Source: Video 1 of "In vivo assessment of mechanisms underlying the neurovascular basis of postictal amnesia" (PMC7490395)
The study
The authors evoke brief electrical seizures in the hippocampus of rats and mice (kindling) and examine neural activity, blood vessels, field potentials, synaptic plasticity and memory afterwards, with or without the COX inhibitor acetaminophen.

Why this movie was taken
It shows 2-photon imaging of dorsal hippocampal CA1 in an awake, head-fixed adult male C57BL/6J mouse free to move on a treadmill belt. Pyramidal neurons express the calcium sensor GCaMP6f (green, brighter when calcium rises); blood vessels appear as dark areas without GCaMP. Seizures are evoked by 1 s of 60 Hz stimulation in the opposite ventral hippocampus, where the local field potential (LFP) is also recorded. Upper left: calcium imaging; upper right: camera view of the mouse; below it: belt speed (labelled 1 min); bottom: LFP (labelled 1 min), with a vertical line probably marking the current time. The printed clock runs from 4:29 to 9:04, apparently min:s. No scale bar; whether this mouse received vehicle or acetaminophen is not stated.

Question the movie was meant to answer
How does calcium in CA1 pyramidal neurons behave before, during and after an evoked seizure, and how does it relate to the LFP and the animal's movement?

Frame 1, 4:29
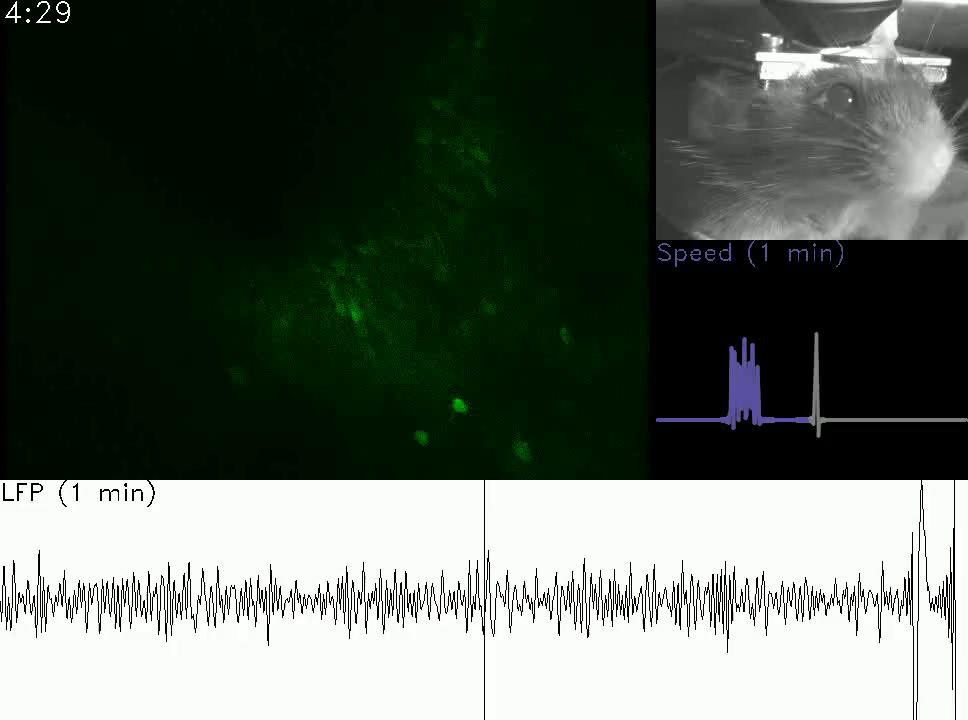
The dorsal CA1 network is in its resting, pre-seizure state. CA1 pyramidal neurons pack their cell bodies into a thin layer, receive excitation from CA3 and send hippocampal output onward. Normally inhibitory interneurons keep their firing sparse, so only small, changing subsets are active together. Each burst of spikes lets calcium in through voltage-gated channels, and GCaMP6f reports it within a fraction of a second, although resting brightness also depends on expression level. Here most of the layer is dim, showing as a faint oblique band of somata, with a few isolated brighter cells that are either more active or more heavily labelled; one frame cannot separate these. The large unlabelled region beside the band may include vessel or tissue outside the focal plane.

If the vertical line marks now, the LFP from the opposite ventral hippocampus is low-amplitude and irregular, with no seizure rhythm. The mouse is still and its eye is open; it ran briefly about 10–15 s ago, and another short movement is imminent. The very large deflections plotted just under 30 s ahead probably mark the stimulation or its onset. That stimulus will test whether discharge driven from the opposite hippocampus recruits these CA1 cells together, and how their calcium recovers afterwards.

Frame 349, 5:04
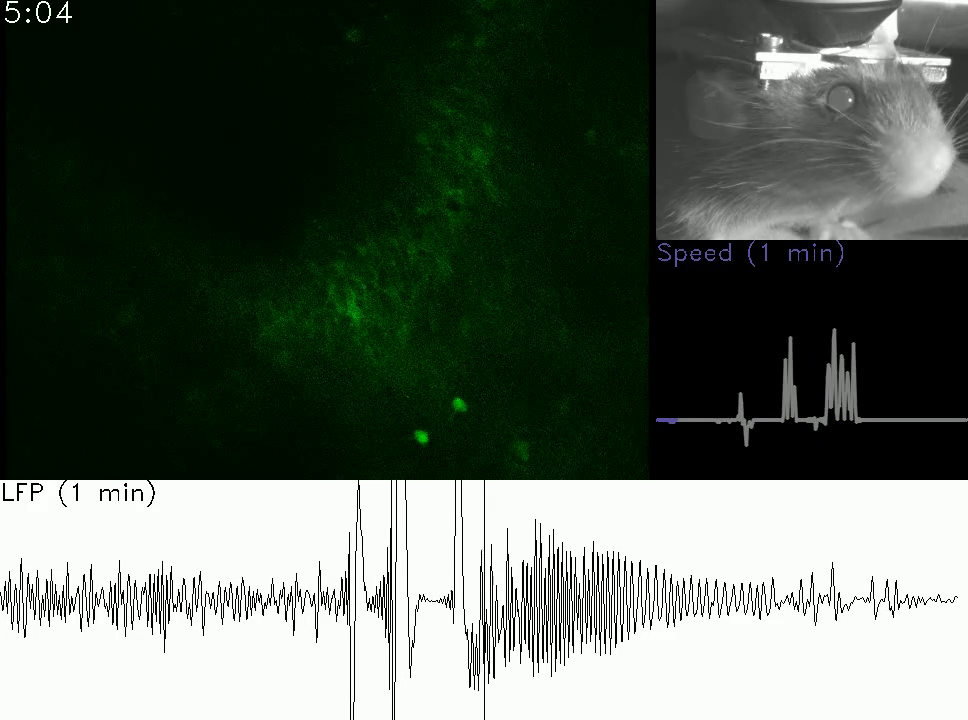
The ventral hippocampus is entering its evoked seizure, while CA1 on the opposite side has answered only with a brief flash of scattered cells, not yet with mass recruitment. Before the stimulus CA1 is sparsely active: single cells flash for one to several seconds, among them the layer's brightest soma near 4:34 and a cell outside the layer near 4:35 that glows enough to reveal its processes. Such flashes fit spike bursts whose calcium is then pumped out. These two follow the mouse's brief movement near 4:30; otherwise it stays still.

The LFP shows three off-scale deflections, near 4:56, 4:58 and 5:02, with an almost flat trace between the last two. At the second, at least five separate cells in and beside the layer brighten within about a second, then fade by 5:02. A stimulus-driven volley through commissural and CA3 pathways probably fired them, which would place the stimulation near 4:58, although coincidence is possible. Rhythmic discharge shows from about 5:02, once the trace returns.

By 5:04 the layer is only slightly and diffusely brighter. Early synaptic input to the neuropil could do this; the cells keep their lateral positions, though a small depth shift could contribute.

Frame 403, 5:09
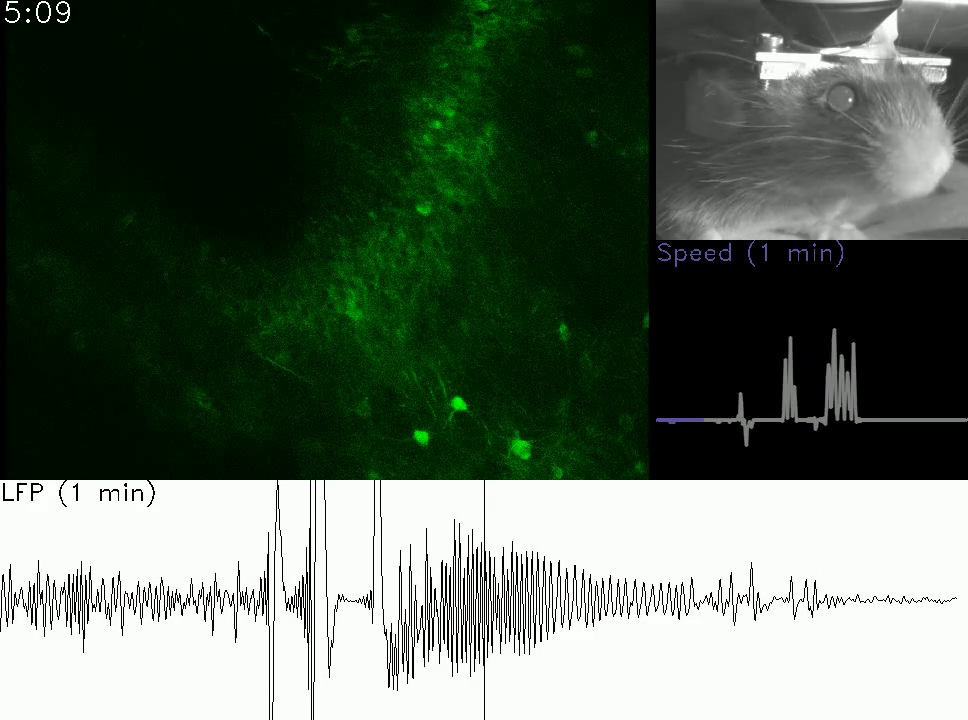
The seizure is now recruiting CA1 on the side opposite the stimulus, and it does so from one end of the layer toward the other. GCaMP6f signal begins to climb near 5:05 at that end, reaches half of its first rise there by about 5:06–5:08, and lags by 2–4 s in the middle stretch. Scattered cells outside the layer also brighten, one of them going from barely visible to among the brightest. Thin processes beside the layer light up, probably dendrites carrying calcium as synaptic input and back-propagating spikes open their channels. Because cells in several places brighten while staying put, real calcium entry explains this better than a focal shift.

The rise lags the first visible ventral rhythm by about 3 s and comes as that discharge grows large and fast. Probably the discharge had to strengthen and spread through commissural and CA3 inputs before overcoming local inhibition, with each volley adding calcium faster than pumps remove it. Recruitment is still graded: many somata remain dim. The belt stays still, so locomotion is not driving the rise.

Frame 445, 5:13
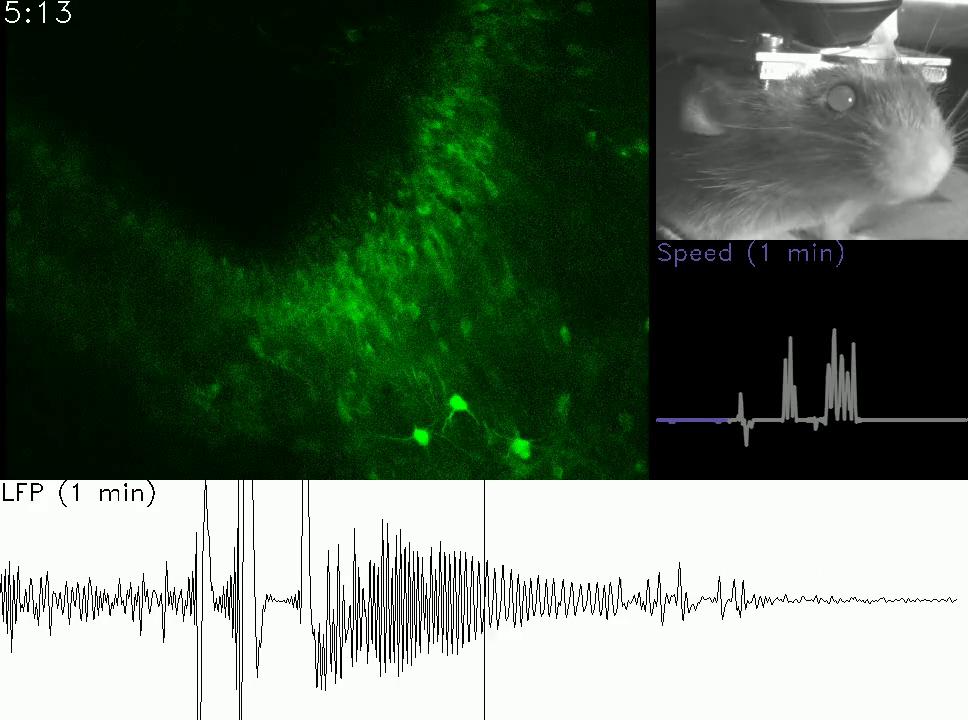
CA1 recruitment is deepening and spreading along the layer. The end recruited first reaches its maximum near 5:11 and then holds or slips slightly, while the middle stretch keeps brightening through 5:13 and the far, dim arm lights up too, so labelled tissue now curves around the dark region. Repeated synchronous volleys are probably adding calcium faster than pumps and exchangers clear it. Three cells outside the layer stay intensely bright with calcium-filled processes extending from their somata; they could be displaced pyramidal cells or interneurons, which this label alone cannot settle.

Meanwhile the ventral discharge has passed its largest amplitude, and its waves are shrinking and spacing out. Much of CA1 therefore keeps gaining calcium as the ventral seizure begins to wane. Slow calcium accumulation could explain this, as could local CA1 firing still building; without a CA1 electrode, the two cannot be separated.

By 5:13 the layer's somata look streaked and some processes have faded, so tissue movement or a focal shift probably adds to the final pattern change. The mouse's ear changes position then too, but the belt remains still.

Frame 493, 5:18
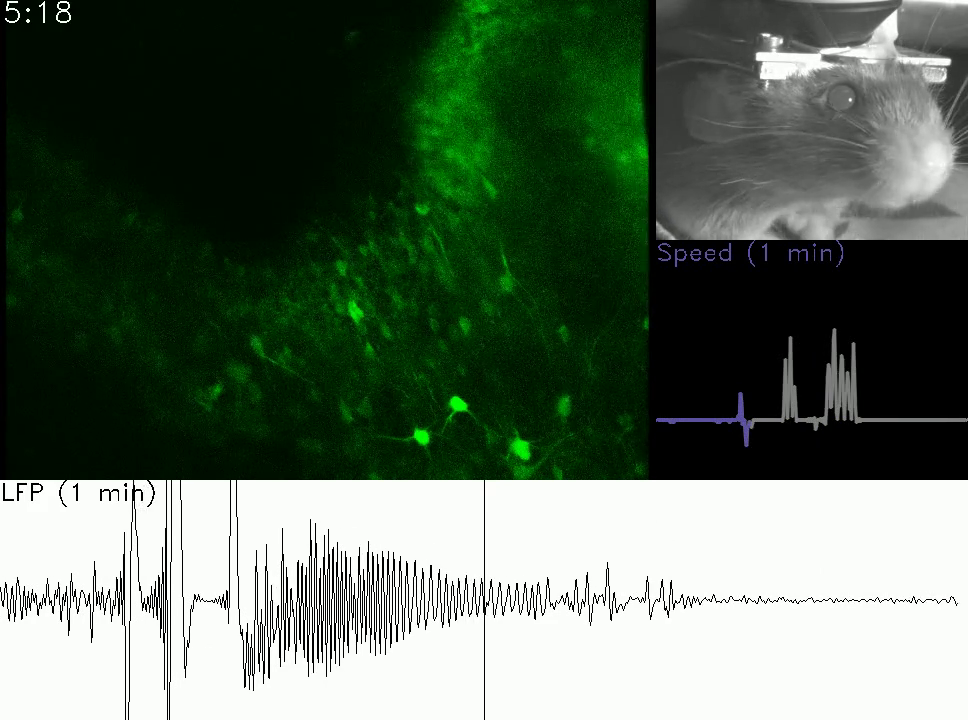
CA1 activity is no longer uniform: as the ventral discharge shrinks into smaller, slower waves, the whole pyramidal layer loses much of its diffuse GCaMP6f glow, the middle falling by about three quarters of its first rise, before a new rise begins at one end. From about 5:15, individual somata and a few dendrites stand out from the fading haze. Weaker synchronous input probably lets neuropil and many cells clear calcium while some neurons keep firing, although a focal shift may contribute. The three bright cells outside the layer are at the ceiling of the display, so a partial decline there would be hidden.

From about 5:17, the layer brightens again at the end that was recruited first, and by 5:18 this end and the previously dim tissue beside it glow broadly, blurring cell boundaries. This could be the leading edge of a spreading depolarization, in which failing ion gradients flood neighbouring cells with calcium; such waves follow seizures in other work, including in hippocampal CA1 (PMC8044138). A second local seizure focus or movement could also contribute: the mouse shifts posture and the belt jerks forward and back from about 5:16 to 5:17.5, just before and as the rise begins. A true wave should advance along the layer next.

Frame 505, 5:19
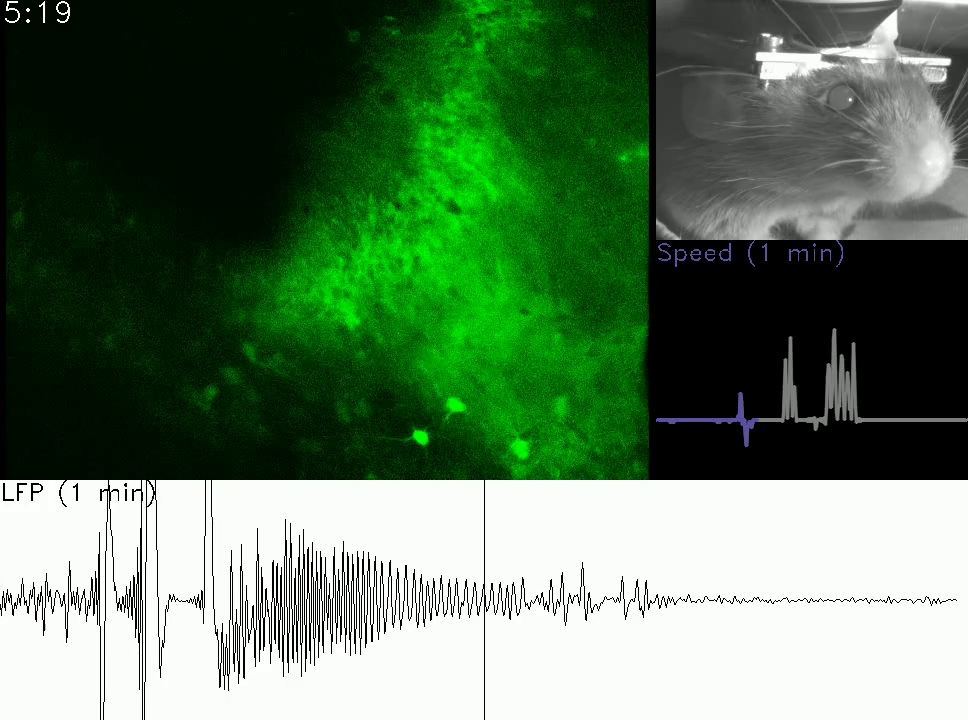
A calcium wave is now sweeping through CA1, as predicted if the rise at the end of the layer was a leading edge. Within about 1.5 s, the GCaMP6f front runs along the pyramidal layer from that end to past its middle, while a broad band crosses the flanking neuropil and reaches the bright cells outside the layer. Neurons ahead of it stay dim until it arrives. Those bright cells hold their positions, so this is not a focal shift.

The contiguous flooding of somata and neuropil favours spreading depolarization, in which potassium and glutamate release recruit neighbouring cells and open calcium channels and NMDA receptors. Judged by soma size, the speed is roughly 0.1–0.2 mm/s, at or above the usual range, so a propagating seizure front remains possible without a local electrode.

Behind the front, the first-lit flank is already dimmer than the crest. The opposite ventral LFP continues its small rhythmic waves unchanged, so the event appears local to this CA1. The belt is almost still, so running is not driving it.

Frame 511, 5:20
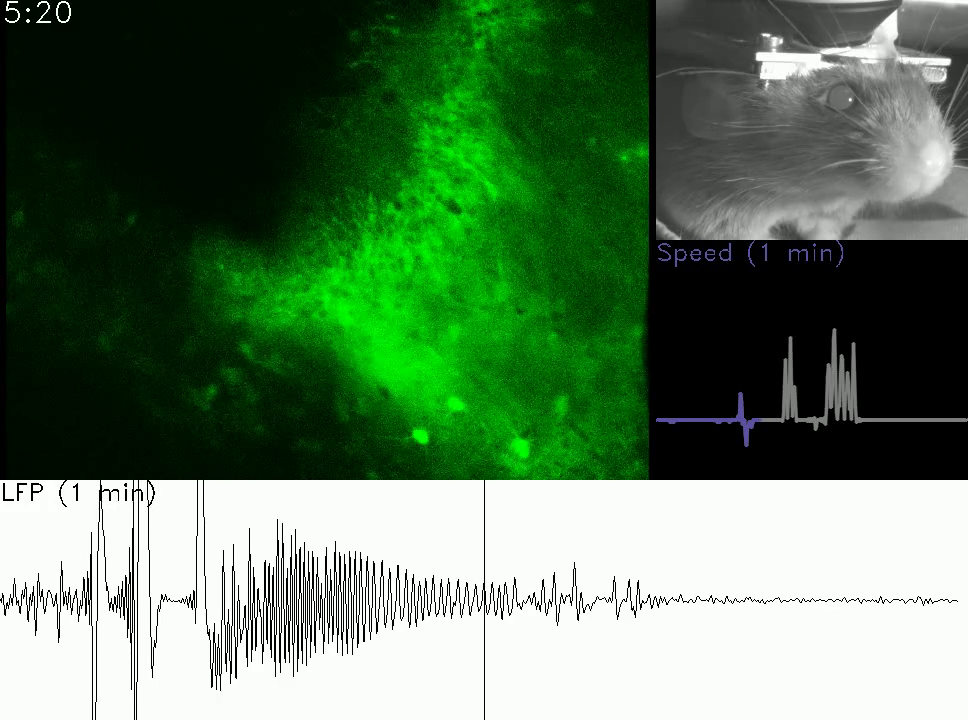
The calcium wave keeps advancing through CA1. In roughly half a second, the GCaMP6f front extends farther along the pyramidal layer into previously dim tissue. A concentrated crest builds in the neuropil between the layer and the bright outlying cells, where individual somata and processes can no longer be told apart. Dim cells just beyond this edge have not yet lit up, and the bright cells hold position, so recruitment still passes to neighbouring tissue rather than everywhere at once.

Behind the crest, the first-lit neuropil has lost roughly a quarter to a third of its rise within about a second but remains several times brighter than before the seizure, while the layer's somata stay bright and their outlines sharpen. Dendrites and axons, with more membrane per volume, may shed part of their calcium faster than cell bodies. An early overshoot followed by lasting elevation would suit spreading depolarization; a complete, quick return would suit a travelling seizure discharge, so how long the tissue stays bright should help separate them. The opposite ventral rhythm continues small and regular, and the belt stays still.

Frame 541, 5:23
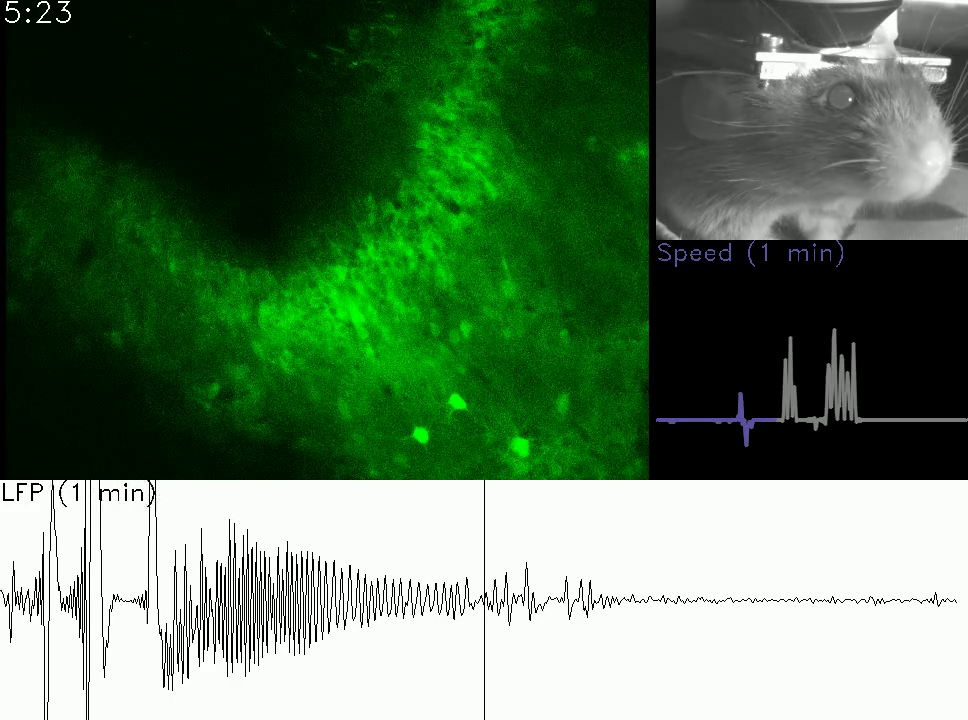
The calcium wave has now crossed the whole visible CA1 layer, about 5 s after it entered at the opposite end. Between 5:20 and 5:22 its front runs into the last dim arm of the layer, which lights up more weakly and diffusely than the crest did, perhaps because of sparser labelling, poorer focus or a weakening wave. The front also slows, from about 0.2 mm/s near its entry to about 0.1 mm/s in this arm, judging scale by soma size. In other work on neocortex, a wave ending a seizure travelled at 0.07 mm/s and an invading seizure front at 0.42 mm/s (PMC10809036), so this one lies nearer the slow kind.

Behind the front, the crest in the flanking neuropil loses about a third of its rise in 2–3 s, letting separate cells emerge, but it stays far above the pre-seizure level, as do the pyramidal somata. This lasting elevation of both compartments fits spreading depolarization, in which cells need time to restore ion gradients; continued firing could also hold calcium up. No second front has followed, which slightly favours a single spreading event.

The regular ventral rhythm begins to break up around 5:22–5:23, so that seizure is nearing its end as the wave finishes its crossing. The belt remains still.

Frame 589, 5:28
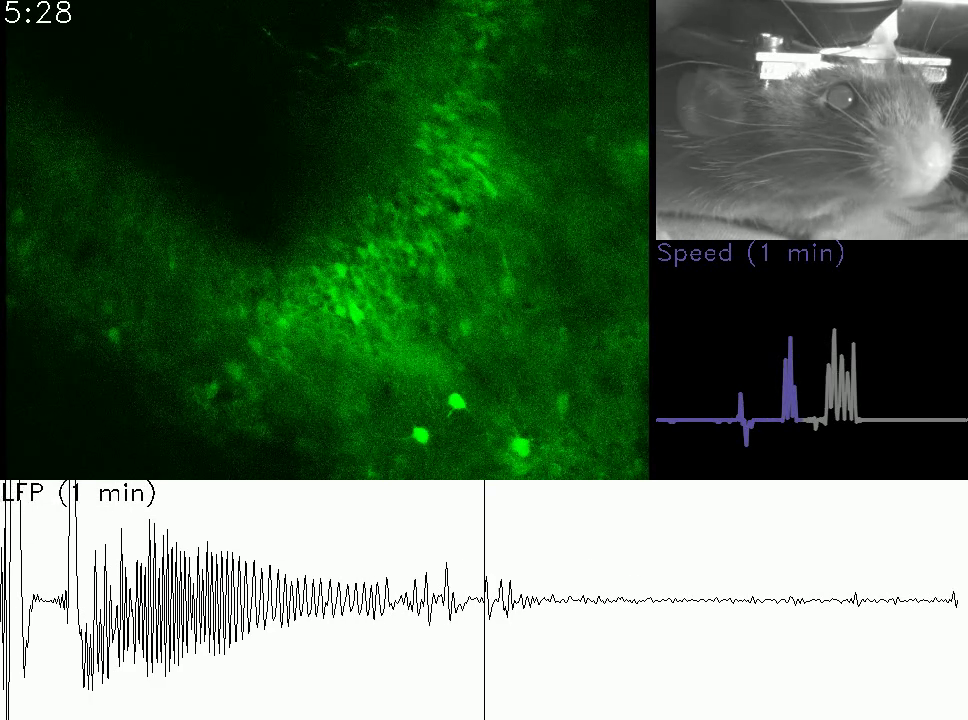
CA1 is clearing the calcium the wave left behind, slowly and unevenly. Over about 5 s, the neuropil around the layer's middle and upper somata falls from roughly three quarters to just over half of its wave peak, and the last arm to light up dims as well. Many somata in the middle and upper stretch of the pyramidal layer fall less, to about 70%, so they stand out individually. The three outlying cells remain at the ceiling of the display, which would hide a modest change.

GCaMP6f itself usually decays within about a second, so this lingering signal in neuropil as well as somata probably means that pumps and exchangers are still working against a heavy calcium load, or that some cells continue to fire. No second front enters. Both observations favour a single spreading depolarization over repeated seizure waves.

The ventral discharge has broken into isolated, irregular spikes, with only a few left before the plotted trace turns nearly flat, as in postictal suppression. The mouse shifts posture and moves the belt in short bursts from about 5:24 to 5:27. CA1 calcium keeps falling through them, so movement evokes no visible population rise.

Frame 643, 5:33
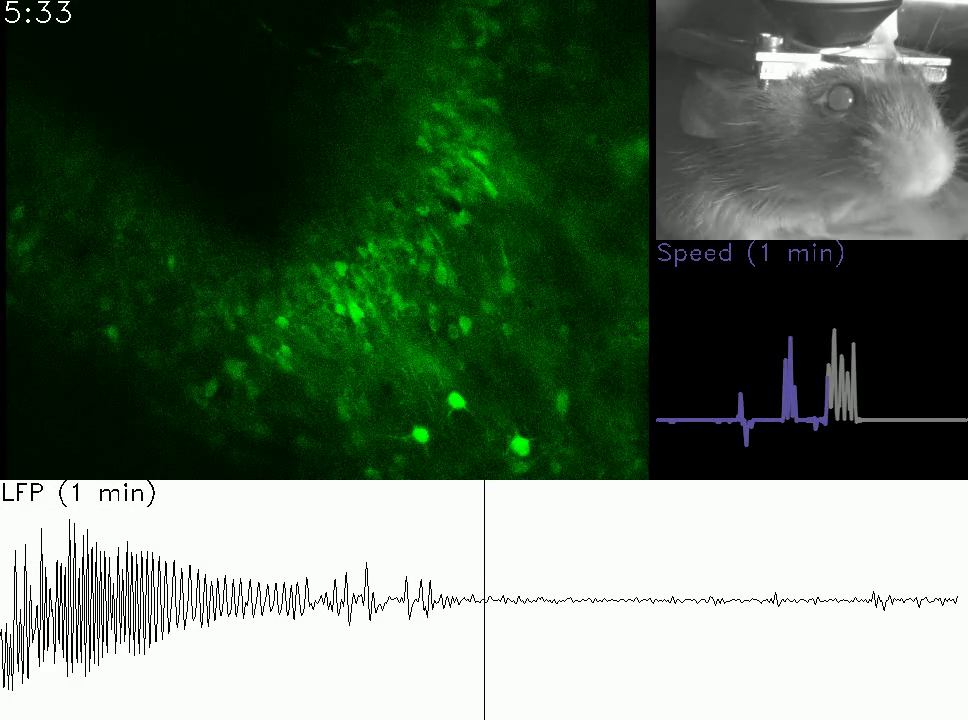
The ventral seizure ends in this interval, and CA1 continues its slow recovery. The last ventral spikes fall before about 5:30, roughly 28 s after the rhythm began, and the LFP is then nearly flat. Failing excitation, lingering potassium-driven inactivation and adenosine-mediated inhibition are known contributors to such silence, but none is measured here.

In CA1, calcium keeps draining from the neuropil beside the layer and in the last-lit arm, so dim somata that were veiled by haze now stand out one by one. Many layer somata remain bright more than 10 s after the wave. With the ventral drive gone, continued seizure input is a weaker explanation, leaving slow ion and calcium recovery, as after spreading depolarization, as the likelier cause. Persistent local firing remains possible, since the electrode is on the other side.

The mouse partly closes its eye near 5:32, then shifts and starts moving the belt at 5:33, with no population calcium rise so far.

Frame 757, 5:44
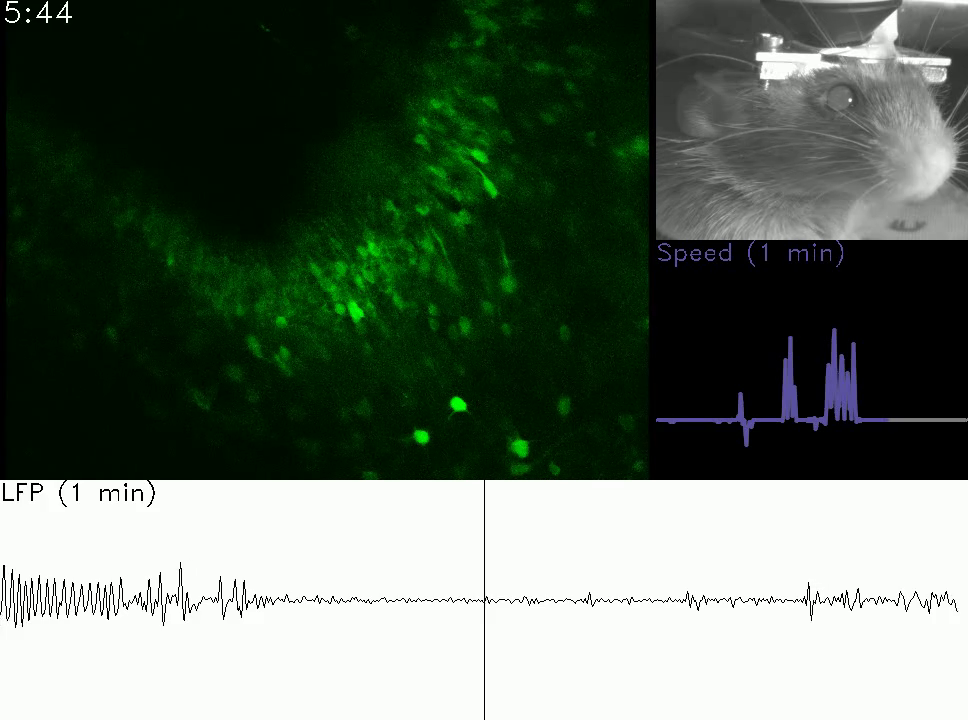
CA1 pyramidal cell bodies settle onto a high-calcium plateau while the tissue around them keeps clearing. From about 5:36 in the upper layer and 5:40 in its middle, somatic GCaMP6f signal almost stops falling and holds at roughly 40–55% of its wave peak, more than 20 s after the wave. The neuropil beside the layer drops close to its pre-seizure level by 5:44, and after 5:40 scattered deeper somata begin to dim. With the ventral LFP nearly flat throughout, such a plateau points to cells that stay depolarized or calcium-loaded until ion gradients recover, as after spreading depolarization, although local firing cannot be excluded.

The mouse moves the belt in bursts until about 5:39, then settles into a new posture. No population calcium surge accompanies this movement, which fits a CA1 network temporarily unable to respond normally, but the movement is too brief and the earlier baseline too limited to show that.

From about 5:37, elongated somata and dendrites sharpen, and the layer shows as a more continuous curve around the dark region. Fading haze accounts for much of this, and because cells also shift slightly, a small focal change probably contributes; the newly distinct band is therefore not good evidence of renewed activity.

